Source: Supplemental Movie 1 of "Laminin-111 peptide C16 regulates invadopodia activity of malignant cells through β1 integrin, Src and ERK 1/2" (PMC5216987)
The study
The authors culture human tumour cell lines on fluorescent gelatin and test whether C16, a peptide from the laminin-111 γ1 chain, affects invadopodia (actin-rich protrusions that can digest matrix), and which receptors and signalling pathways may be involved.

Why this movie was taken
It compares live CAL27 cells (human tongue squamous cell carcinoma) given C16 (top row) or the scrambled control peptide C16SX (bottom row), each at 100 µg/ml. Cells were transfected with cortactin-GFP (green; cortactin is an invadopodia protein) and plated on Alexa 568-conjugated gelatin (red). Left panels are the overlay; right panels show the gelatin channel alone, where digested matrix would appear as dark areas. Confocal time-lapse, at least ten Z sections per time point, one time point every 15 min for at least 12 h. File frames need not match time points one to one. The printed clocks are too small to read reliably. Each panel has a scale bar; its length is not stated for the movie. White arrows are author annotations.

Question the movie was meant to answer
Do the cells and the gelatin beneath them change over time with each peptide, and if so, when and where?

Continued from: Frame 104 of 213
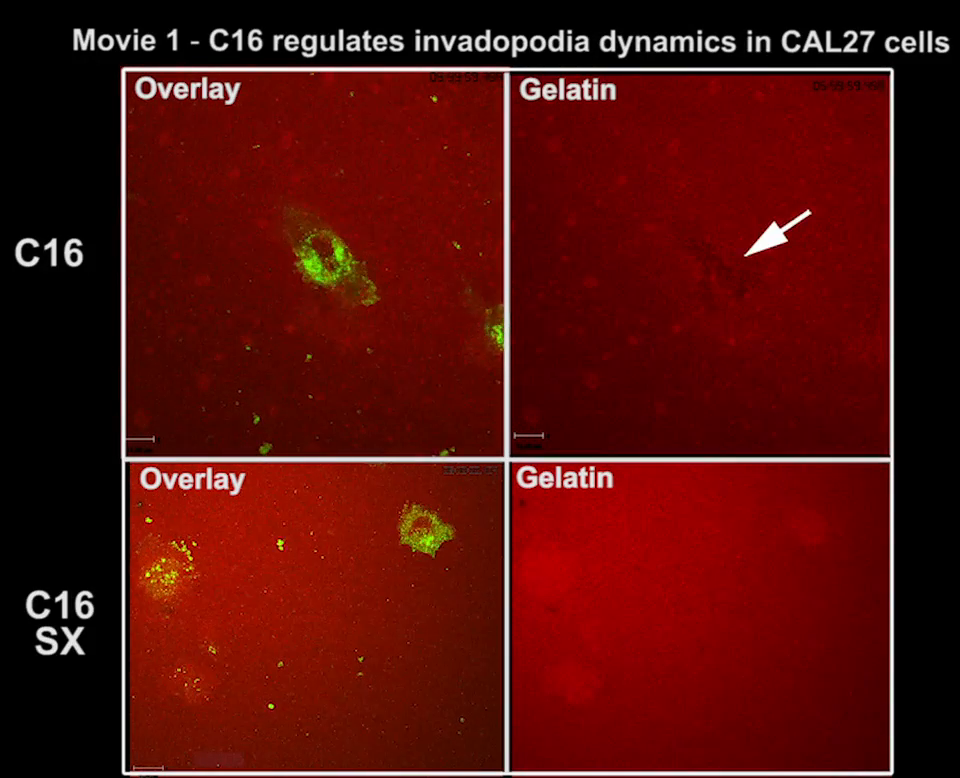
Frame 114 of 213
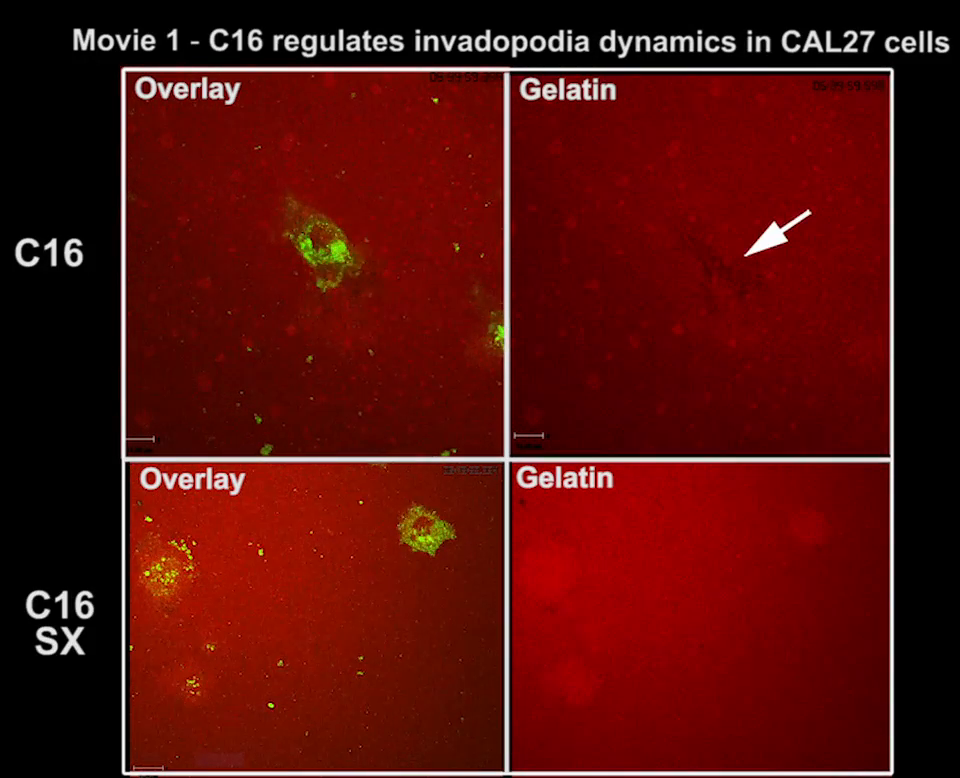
The C16-treated cell keeps extending its matrix defect while it redirects its protrusion. The dark gelatin band lengthens under the cell body toward the upper lamella and thickens at its lower end, although the layer as a whole brightens only slightly; the clearly dark area nearly doubles in half an hour. This fits continuing ventral digestion, though tearing along the cell's axis remains possible.

The cortactin-edged lower lobe holds its position at first, then is replaced within one 15 min step by a shorter lobe on the neighbouring part of the margin, as if one protrusion withdrew while another formed beside it. Weak cortactin lingers where the old lobe was. The lower end of the band now lies largely outside the bright lobe, which argues against shading by the overlying lobe and supports lasting matrix loss. Cortactin thickens on the lower side of the central gap and sharpens at the upper lamella's tip, fitting actin remodelling at both ends.

In the control, the filled cell's blunt point softens and the small cell gathers its cortactin into a tight cluster, while the larger keeps its puncta. Their gelatin still shows no comparable loss.

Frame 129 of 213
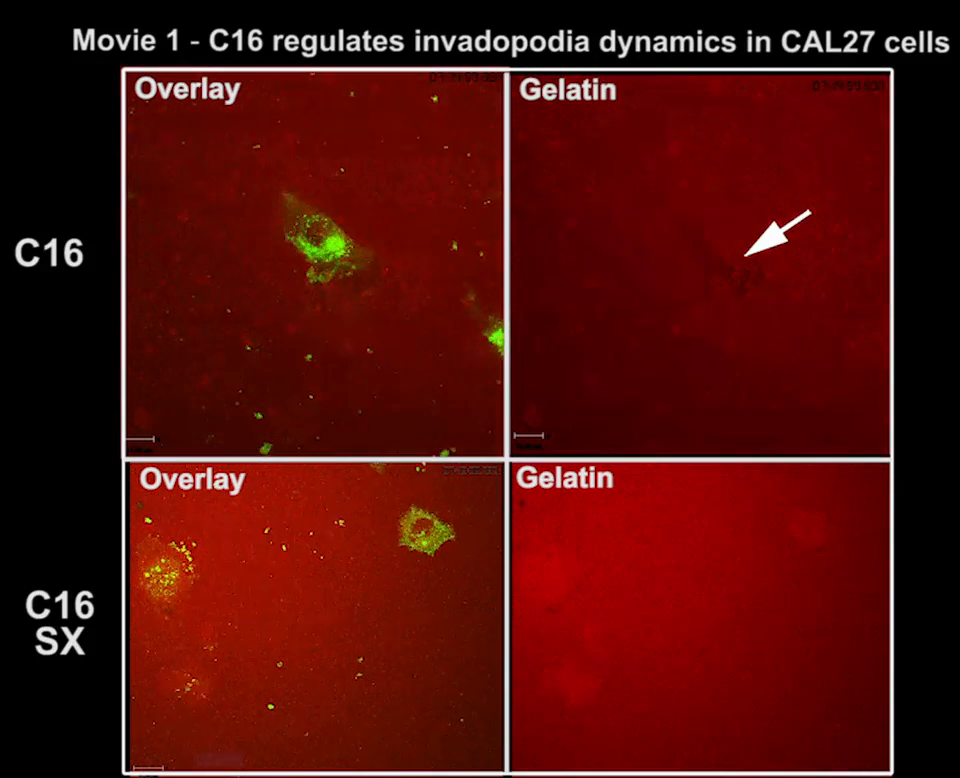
The C16-treated cell is gathering cortactin into one large pool while its edge keeps remodelling. The thickening on the lower side of the central gap condenses into a dense, bright cluster, and the short lobe below becomes a broader fringe with puncta. Thin cortactin-poor sheets, probably lamellae, are clearer at the upper end and on the flank near the gelatin defect. The dense pool could be ventral actin, but also perinuclear endosomes, so its growth does not by itself show more invadopodia.

The dark band keeps its place and its lower patch broadens a little on the flank side, beneath the thin lamella, so digestion probably continues there. At the end the whole layer dims and its fine texture blurs, yet the band remains visible against its surroundings. That is a focus or illumination change, so neither repair nor new digestion can be inferred from it. The neighbour at the field's edge compacts its cortactin and shows a faint extension.

In the control, the filled cell keeps its ring with a cleaner gap, the larger cell keeps its puncta, and the small cell's tight cluster loosens and weakens, again without comparable matrix loss.

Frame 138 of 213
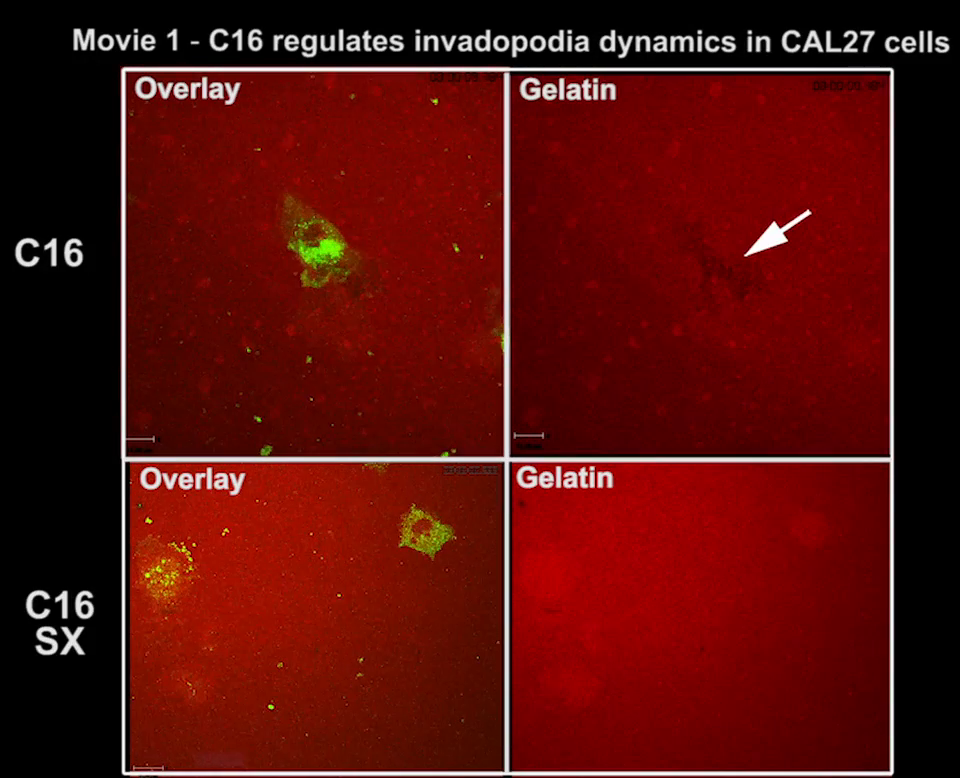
The mark in the matrix outlasts the focus or illumination change, so the gelatin beneath the C16-treated cell was not restored. As the layer's fine texture returns, the dark band becomes crisp again in the same place, and by the end it is a branched patch running from under the cell body to the thin lamella on its flank. It looks broader and more contrasted than before, but the gain is small and the whole layer also brightens, so only its persistence is secure. Branching would fit several digestion sites merging, though tears along lines of traction could look similar.

The cell's dense cortactin cluster spreads into an uneven band below the central gap, and the fringe beneath it draws into a more compact lobe. The pool now overlies part of the defect, which permits a ventral invadopodial source but does not prove one. The neighbour withdraws from the field.

In the control, the filled cell becomes slightly more angular, the larger cell keeps its puncta and the small one weakens further, with no comparable gelatin loss.

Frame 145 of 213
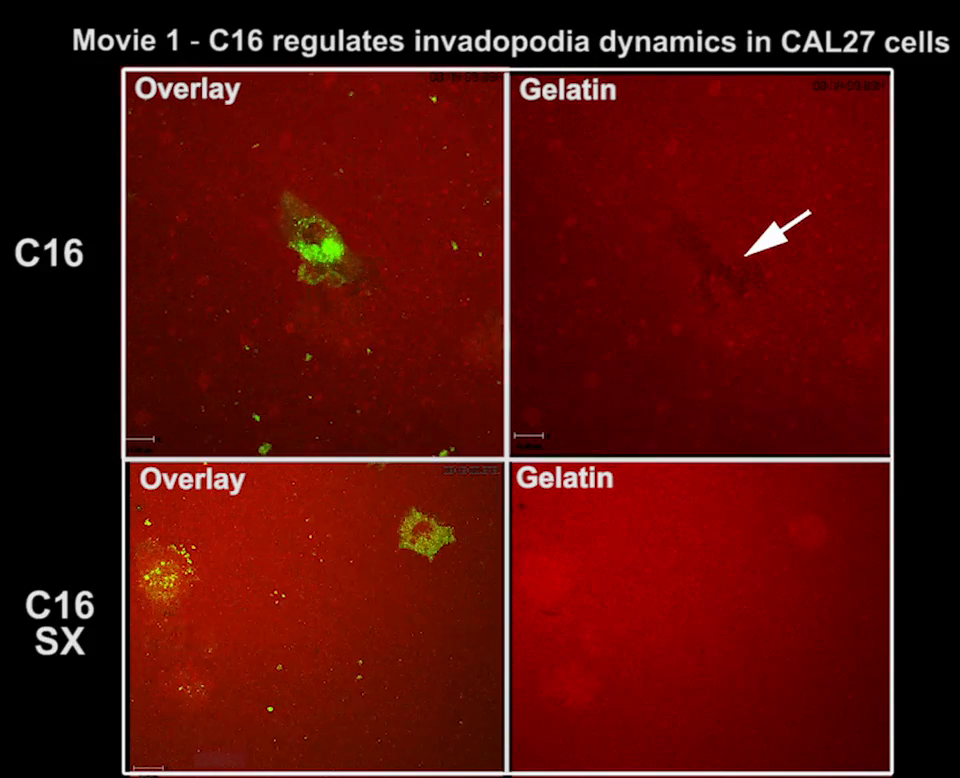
The C16-treated cell's matrix defect now reaches further along the cell's own axis. The branched patch under its lower body and flank stays in place, while the faint darkening at its upper end becomes a more continuous arm running beneath the cell body toward the upper lamella. Because this develops gradually, it fits new ventral digestion joining older sites. The arm is faint and follows the cell's outline, however, so traction or shading by the cell could contribute.

Cortactin gathers again, from an uneven band into a compact, bright cluster below the central gap, with puncta around the rest of the ring. The lower lobe dims inside but keeps a thin cortactin rim, as expected of a thin protrusion with branched actin at its edge. The new arm lies away from the brightest cluster, so cortactin abundance still does not predict where gelatin is lost. The neighbour, still just visible at the start, now leaves the field.

The filled control cell narrows its central gap, and no control cell leaves a comparable mark.

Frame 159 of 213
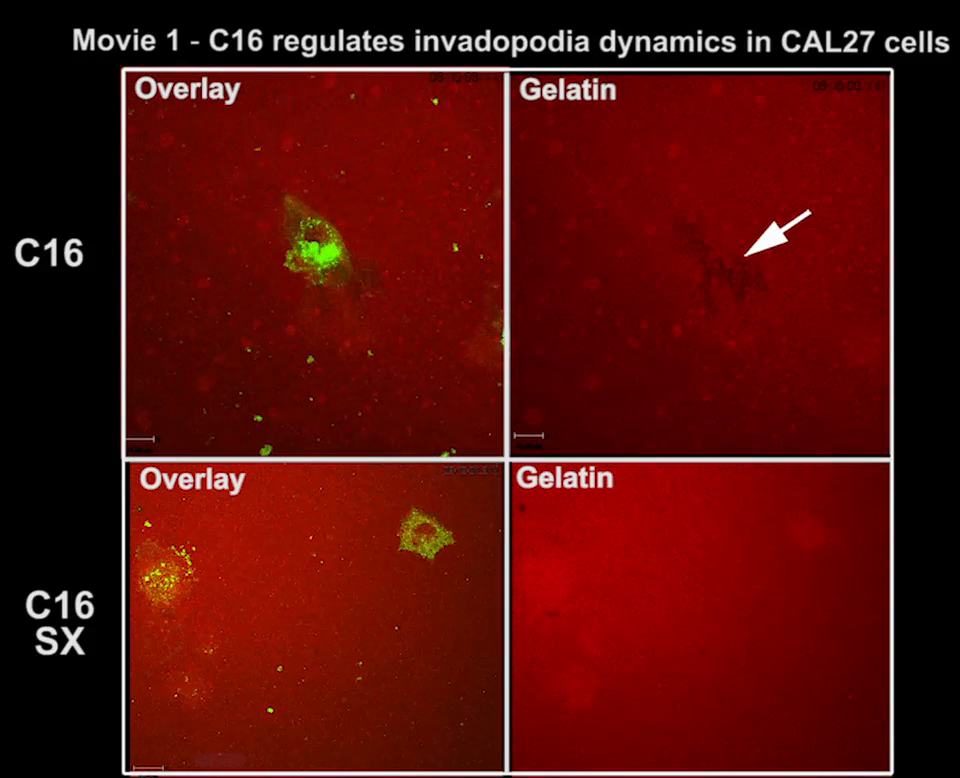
The C16-treated cell is pulling in its lower and flank protrusions, leaving more of its matrix defect uncovered. The cortactin-rimmed lower lobe shortens gradually and merges into a scalloped margin on the side away from the defect, while the thin lamella on the opposite flank fades. Much of the branched dark patch now lies beyond the bright cell body yet stays in place, so shading by the cell cannot explain that part. It is lasting gelatin loss, probably proteolytic, although tearing during retraction remains possible. The upper arm also persists, making it more credible, but it still lies under the cell.

Cortactin remains densest below the central gap, now as a broader, lumpy pool, and the upper lamella keeps a pointed tip. The cell is therefore probably reorganising its actin toward a new shape rather than shutting it down. A labelled neighbour reappears at the field's edge late in the interval.

The control cells largely hold their cortactin patterns, without comparable matrix loss.

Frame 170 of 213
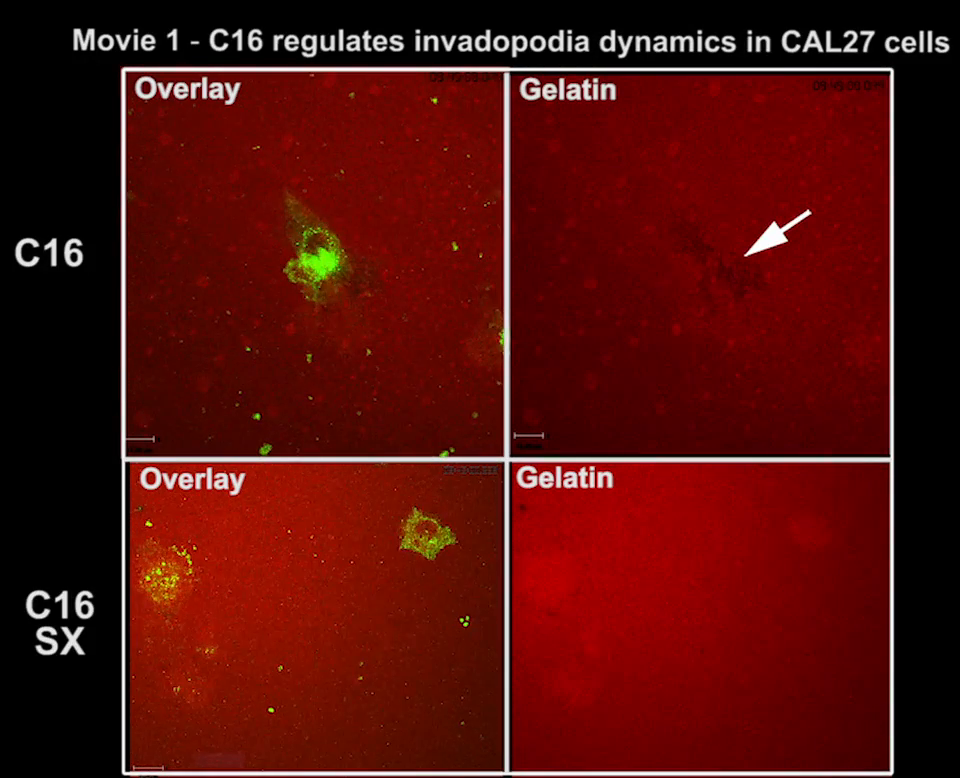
The C16-treated cell is moving its body slightly away from its upper tip, while its matrix defect stays fixed. The central gap and the dense cortactin pool below it shift together toward the lower end, as the upper tip holds its place. The thin sheet between them therefore lengthens, and it could be a stretched, still-adherent tail or a lamella; the frames do not show which. The scalloped lower margin gradually rounds out into a short, cortactin-rimmed lobe, so the earlier withdrawal has given way to modest protrusion.

The pool becomes more compact beneath a clearer ring of puncta around the gap, which is probably the nucleus, so a juxtanuclear vesicle pool is as plausible as ventral actin. The upper arm and branched patch persist and look a little more joined, but the change is close to the layer's flicker and does not establish new digestion.

The neighbour remains at the field's edge. The filled control cell shows a more open central gap, the others change little, and their gelatin shows no comparable loss.

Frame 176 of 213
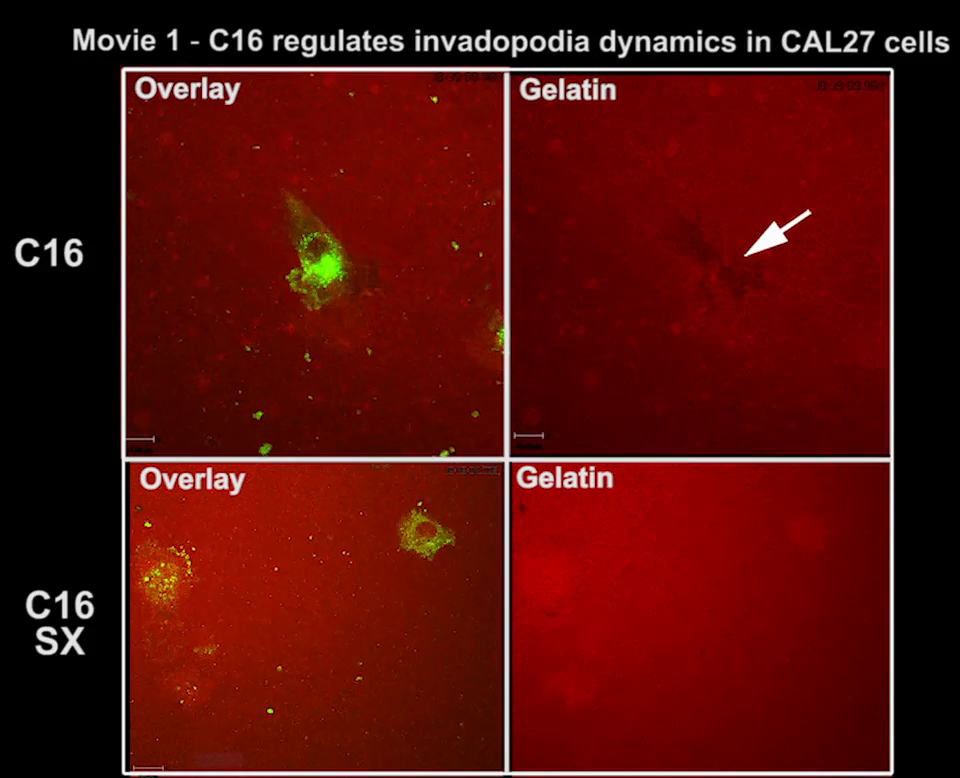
The C16-treated cell continues to move its body away from its upper tip, while the matrix defect stays behind. The central gap and the dense cortactin pool beside it slide a little further toward the lower end and flank, but the tip barely moves, so the faint sheet between them lengthens again. That favours a still-adherent tail over an advancing lamella, though no detachment is seen. Cortactin stays at the rim of the lower lobe, which fits continued branched-actin turnover at that end.

The lower part of the upper arm becomes clearly darker just as the dense pool slides off it, while gelatin under the pool's new position turns paler. Because these changes follow the pool, it probably adds GFP bleed-through or internalised gelatin that masks loss beneath it, and the darkening may be unmasking rather than new digestion. The whole layer then dims and loses texture, which accounts for the smoother look at the end.

The filled control cell draws in several marginal points and opens its central gap. Its bright patch in the gelatin channel covers this cortactin-poor gap as well as the surrounding ring, so bleed-through alone is a poor explanation there. No control cell shows matrix loss.

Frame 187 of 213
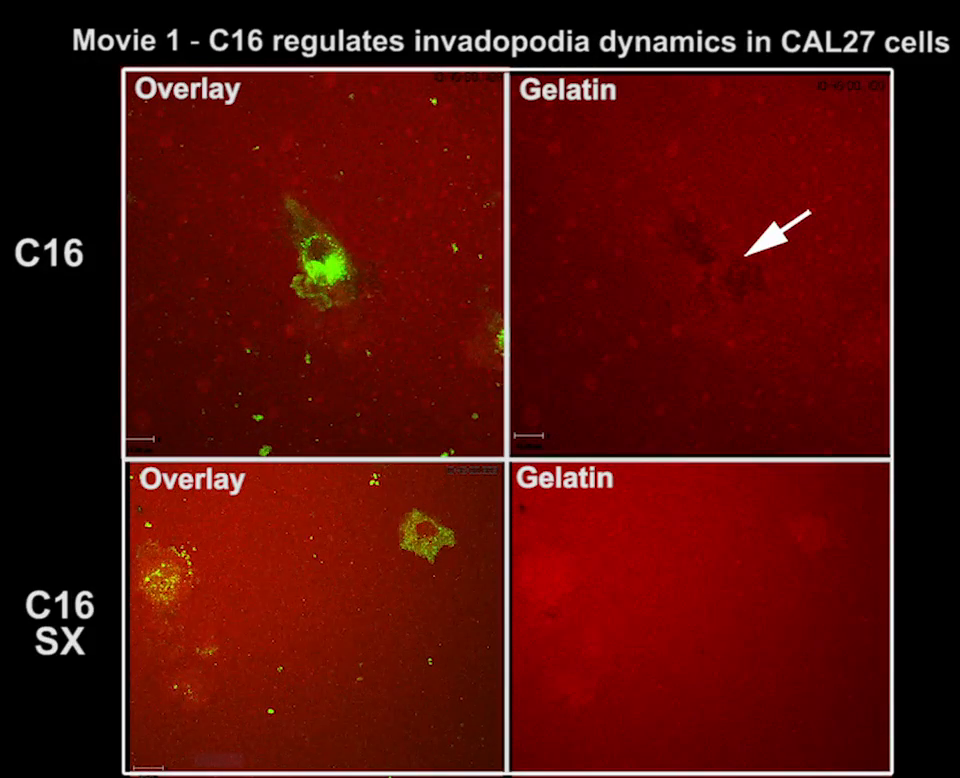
The C16-treated cell nearly stops shifting its body and instead refines its cortactin pattern. The dense pool stays against the central gap, which becomes cleaner and rounder with a ring of puncta, while the lower lobe dims inside but keeps a thin cortactin rim. This fits branched actin at a thin protruding edge and a separate juxtanuclear pool, though ventral actin could contribute to the latter.

The matrix defect stays fixed as the gelatin's fine texture returns, confirming lasting loss. It now resolves into an upper arm under the cell body and a lower patch mostly outside it, with paler gelatin between. The pale zone lies under the dense pool, where the band had been continuous, so cell-associated signal probably masks loss there; new digestion is not shown.

The filled control cell becomes more polygonal and its central gap narrows. A small bright clump appears beyond its margin and then moves farther off, perhaps shed cell material or drifting debris. The control gelatin remains without comparable loss.

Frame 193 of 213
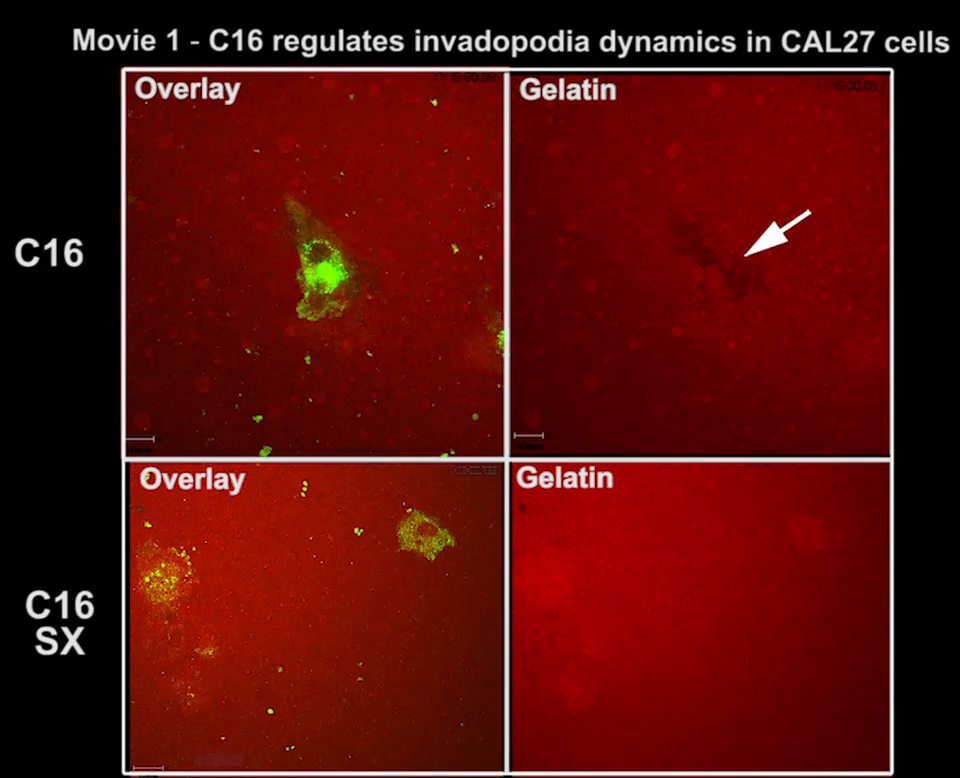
The C16-treated cell renews protrusion at its lower end while its matrix defect stays in place. The scalloped fringe along its side draws in, and cortactin-rimmed membrane gathers into a broad, folded lobe at the lower end that reaches further from the body. The dense cortactin pool moves slightly the same way and the upper tip holds, so the cell elongates. This fits branched-actin assembly at the lower edge with the upper end still adherent.

The lower gelatin patch persists mostly outside the bright body, supporting lasting loss. The upper arm looks fainter as the whole layer brightens, but it is as dark as before relative to its surroundings, so neither refilling nor new digestion is shown. The zone under the dense pool stays pale.

In the control, the filled cell grows more angular and the larger cell's puncta keep their arrangement, without comparable gelatin loss. Bright clumps turn up in new positions far from any cell, favouring drifting debris over shed cell material.

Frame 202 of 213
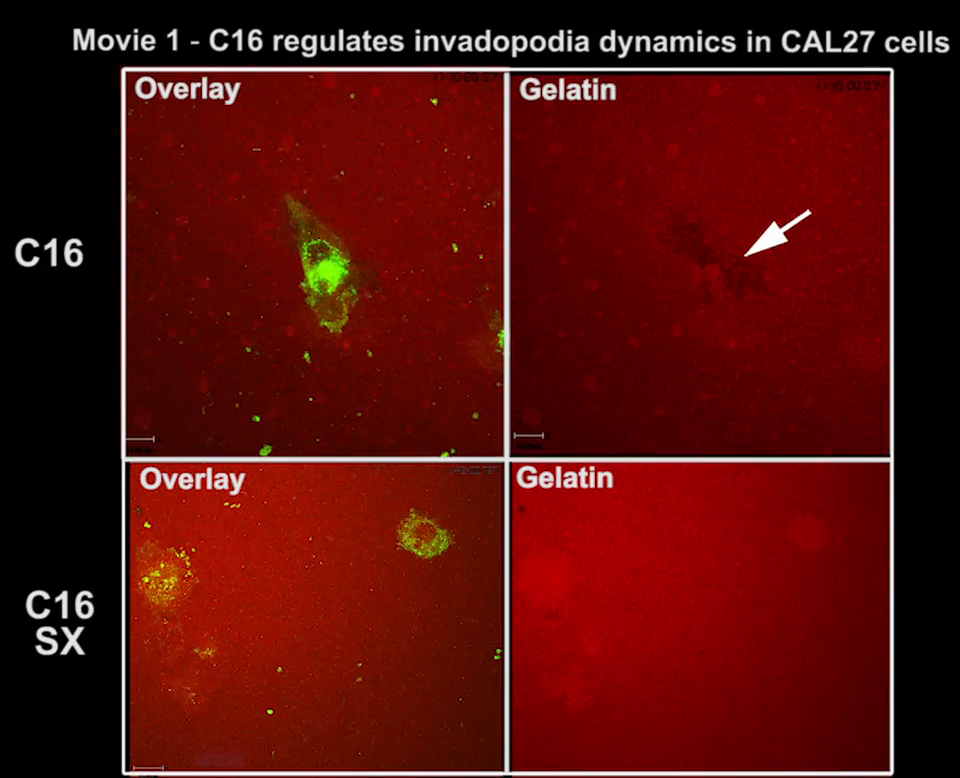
The C16-treated cell is stretching into a narrower spindle, with its upper tip still held in place. The lower lobe, again broad at first, is abruptly replaced by a tapered one that swings toward the defect flank and reaches slightly further, keeping a cortactin-rich rim. This fits branched actin being rebuilt at the lower edge while the upper end stays adherent. The thin sheet on the flank weakens.

The upper gelatin arm keeps its place and depth, and the lower patch persists beyond the bright body. The pale spot between them, under the dense cortactin pool and where some flecks had been, stands out more strongly. It has followed the pool, so GFP bleed-through or internalised gelatin probably masks loss there; this is not evidence of matrix repair, and the true extent of the defect is uncertain.

The filled control cell passes from angular to spiky to rounder around its open gap. The larger cell keeps its puncta, and neither clears its gelatin.

